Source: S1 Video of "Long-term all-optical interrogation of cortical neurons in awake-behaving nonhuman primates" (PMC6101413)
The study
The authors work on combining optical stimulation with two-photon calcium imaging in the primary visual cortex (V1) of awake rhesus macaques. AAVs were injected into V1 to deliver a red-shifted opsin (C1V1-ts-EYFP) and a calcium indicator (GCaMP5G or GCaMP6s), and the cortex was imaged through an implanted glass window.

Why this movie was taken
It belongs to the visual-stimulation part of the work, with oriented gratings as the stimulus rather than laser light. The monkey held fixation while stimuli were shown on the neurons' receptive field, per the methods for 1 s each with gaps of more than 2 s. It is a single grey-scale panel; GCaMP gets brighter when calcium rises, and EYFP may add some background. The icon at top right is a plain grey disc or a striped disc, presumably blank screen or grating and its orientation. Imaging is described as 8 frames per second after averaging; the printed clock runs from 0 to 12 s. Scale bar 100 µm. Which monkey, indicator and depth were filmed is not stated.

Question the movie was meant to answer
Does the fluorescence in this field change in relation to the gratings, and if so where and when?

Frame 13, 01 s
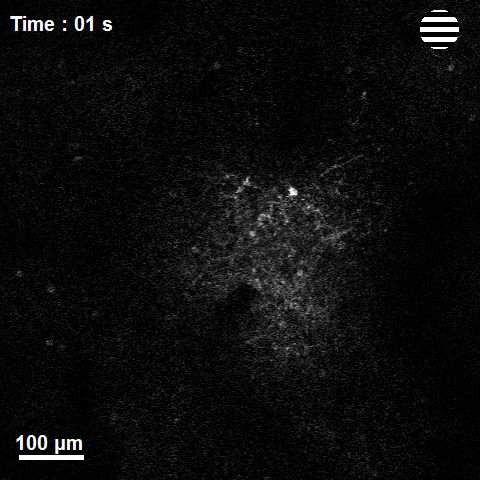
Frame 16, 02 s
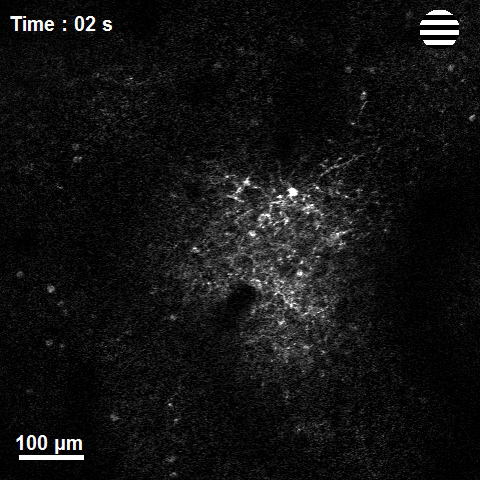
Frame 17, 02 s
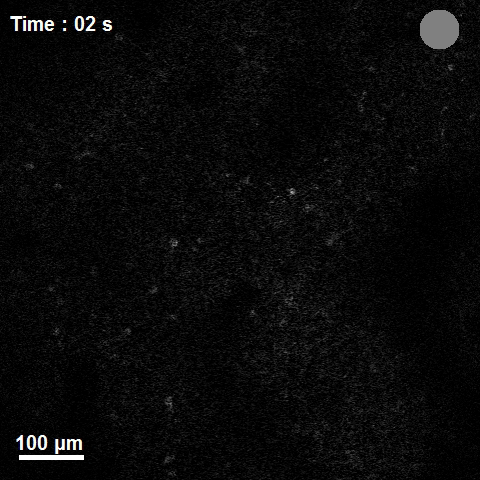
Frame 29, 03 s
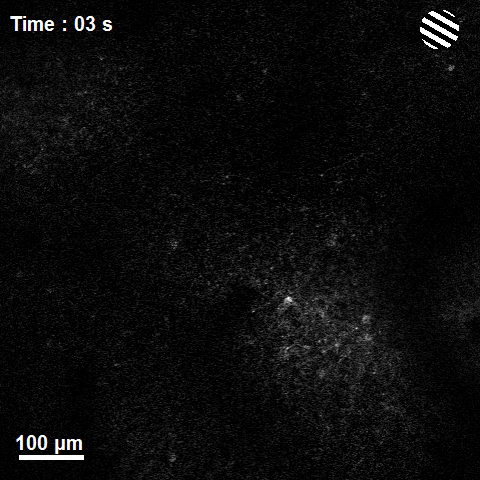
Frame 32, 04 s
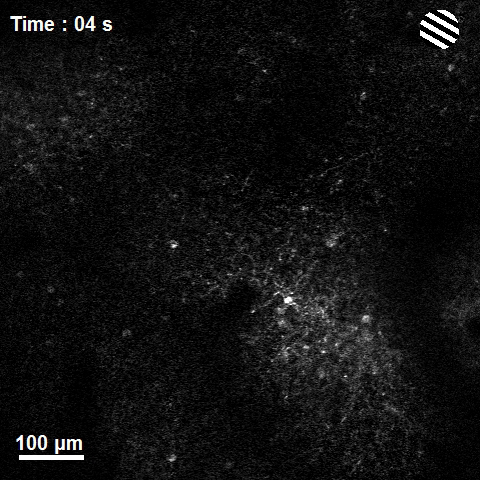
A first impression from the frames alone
One bright soma is accompanied by very different dendritic-looking activity under three neighbouring orientations. Seen: under horizontal the soma is near saturation, but only faint processes fan from it. Under the fifth grating the soma is bright and neighbouring puncta lie mainly on one side. Under the sixth, a thick branched mesh lights up on both sides. Somatic brightness alone does not predict the mesh. Inference: branch-specific synaptic input, dendritic calcium spikes at the best orientation, or processes of other cells tuned to the sixth grating. The simplest alternative is stronger firing under the sixth, with somatic saturation hiding the difference.

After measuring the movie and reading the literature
Bright cell body, unequal branches, partly display saturation
In one spot of monkey visual cortex a cell body lights up to three neighbouring stripe angles while the branches around it light mainly at one; picture clipping explains part of the mismatch, and whether the rest belongs to this cell or to its neighbours cannot be told.

What cannot be tested comes first: no trace or z-stack says which branches belong to this soma, the raw unclipped data are absent, and trials appear to be averaged. The finding therefore concerns one soma and three gratings in one movie, and its cause is open.

The reader saw something real. One soma brightens under the horizontal, fifth and sixth gratings and barely under the others. The mesh near it ends at 83, 11 and at least 137 grey levels above local background. Horizontal activity is the sixth-grating pattern at lower gain (r=0.70), not merely faint fibres. The one-sided picture under the fifth holds only in part: the centre is dark, but left and right mesh are about equally bright.

Part of the mismatch is the display. At the end of the horizontal and sixth gratings 80-90% of soma pixels are clipped. Before clipping the soma is already ordered sixth, horizontal, fifth (55.7, 6.4, 0.6), as the mesh is. So somatic activity does predict the rank of the mesh.

A steeper branch tuning remains in the fit: sixth to fifth is 2.5-fold in the soma and 12-fold in the near mesh. It holds in 9 of 10 near segments, 20 of 26 overall. Against it, mesh-to-soma ratios at a matched early frame are 0.20, 0.12 and at most 0.38, much closer together. The baseline is floored at zero, and the fit assumes one time course.

The remainder could be supralinear dendritic or indicator signals, or processes of other cells. A separate soma lies inside the mesh, the mesh is wide, and background alone rises 3-fold. In the laser movie of the same field the mesh rises in 6 of 6 epochs with a matching pattern (0.59 against 0.13-0.45 for shifted copies). The soma is not a prominent cell there, yet it still exceeds the mesh in 3 of 6 epochs. Depth may differ, so this is only suggestive. Nothing needs branch-specific input or dendritic spikes, and averaged 8 Hz frames could not show them.

The paper plots this mesh as a uniform patch in S3 Fig B and its edge in Fig 2B, without comparing soma and branches. On Day 292 no comparable mesh is seen. The nearest result I opened is in mouse V1, where weak somatic events fade in the tuft. At most one unidentified macaque example is left as new. I rate it low: partly a clipping effect, otherwise ambiguous and of a known kind.

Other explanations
R1 Clipping only, branches linear in the soma (about 10%). For: 80-90% of soma pixels clipped. Against: unclipped soma 95 with mesh 4.2 (frame 77) but soma 56 with mesh 34 (frame 91), a check. Not excluded: the frames compared are at different times after onset, signals are floored at zero, and under horizontal at frame 11 mesh and soma are both about 6, so the mesh/soma ratio falls with time. Time-matched at the fourth frame, mesh/soma is 0.20 / 0.12 / at most 0.38, a much smaller spread with the last soma value clipped.
R2 Mesh mainly other neurons (about 20%). For: embedded soma, domain geometry, S2. Against: convergence on the soma; S2 soma exceeds mesh in 3 of 6 epochs.
R3 Branch-specific input or dendritic spikes in this cell (about 8%). For: late 5:6 ratio varies from about 0 to 0.5 among the 10 near segments. Against: the exception lies on the side nearest the fifth-grating domain; pattern is common to gratings 1 and 6. Untestable in averaged 8 Hz frames.
R4 Motion, focus or splicing (about 2%). Soma position stable to 1-2 px; fine pattern recurs. Splicing of averaged clips is likely but does not make spatial differences.

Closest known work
Nearest: PMC6974354 (opened), mouse V1 layer 5, GCaMP6s: soma and tuft strongly coupled, about 40% of somatic events attenuate before the tuft depending on amplitude and distance, coupling unaffected by visual stimulation. Same: weak somatic response, little dendritic signal. Differs: identified cells, apical tuft, mouse. Left as new: at most one unidentified macaque example.
PMC7000673 (opened): macaque V1 dendritic glutamate imaging; inputs fit the local orientation map; dendritic calcium imaging largely gave weak signals.
PMC6821494 (opened): mouse motor cortex, most dendritic transients coincide with global events, with branch modulation. PMC12929537 (opened): human L2/3 dendritic calcium is a non-linear transform of back-propagating spikes; cites supralinear calcium influx in L2/3 tufts (Waters 2003, not opened). Smith 2013 (dendritic spikes sharpen tuning) is known only as cited in PMC6974354; not available. PMC6879601: abstract only.

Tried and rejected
Against or unhelpful to my reading: time-matched mesh/soma ratios differ far less than end-of-stimulus ones; 6 of 26 segments are not steeper than the soma; soma exceeds mesh in 3 of 6 laser epochs; left and right mesh equal under grating 5.
Per-branch linearity on unclipped segments: only 1 of 26 qualified. Threshold-linear curve dropped: the fit gave a steeper upper part. A power of about 2-3 comes from three points and one shared time course, so it is not a measured law. Branch onset latency not attempted: 8 Hz and floored baseline. First S2 registration (54 px) was caused by padding; maps gave 0,0.
Blanks: first blank frames resemble each other (r 0.77-0.83) and the mean of all gratings (0.76-0.83) more than the grating just shown (0.34-0.60; my first report misquoted this range), so segments look like spliced trial averages (inference). My first report also overstated mesh span (over 150 px; measured about 120) and the number of searches. PMC8060029 gave no passage on non-linearity. No other soma was tested for the same effect.

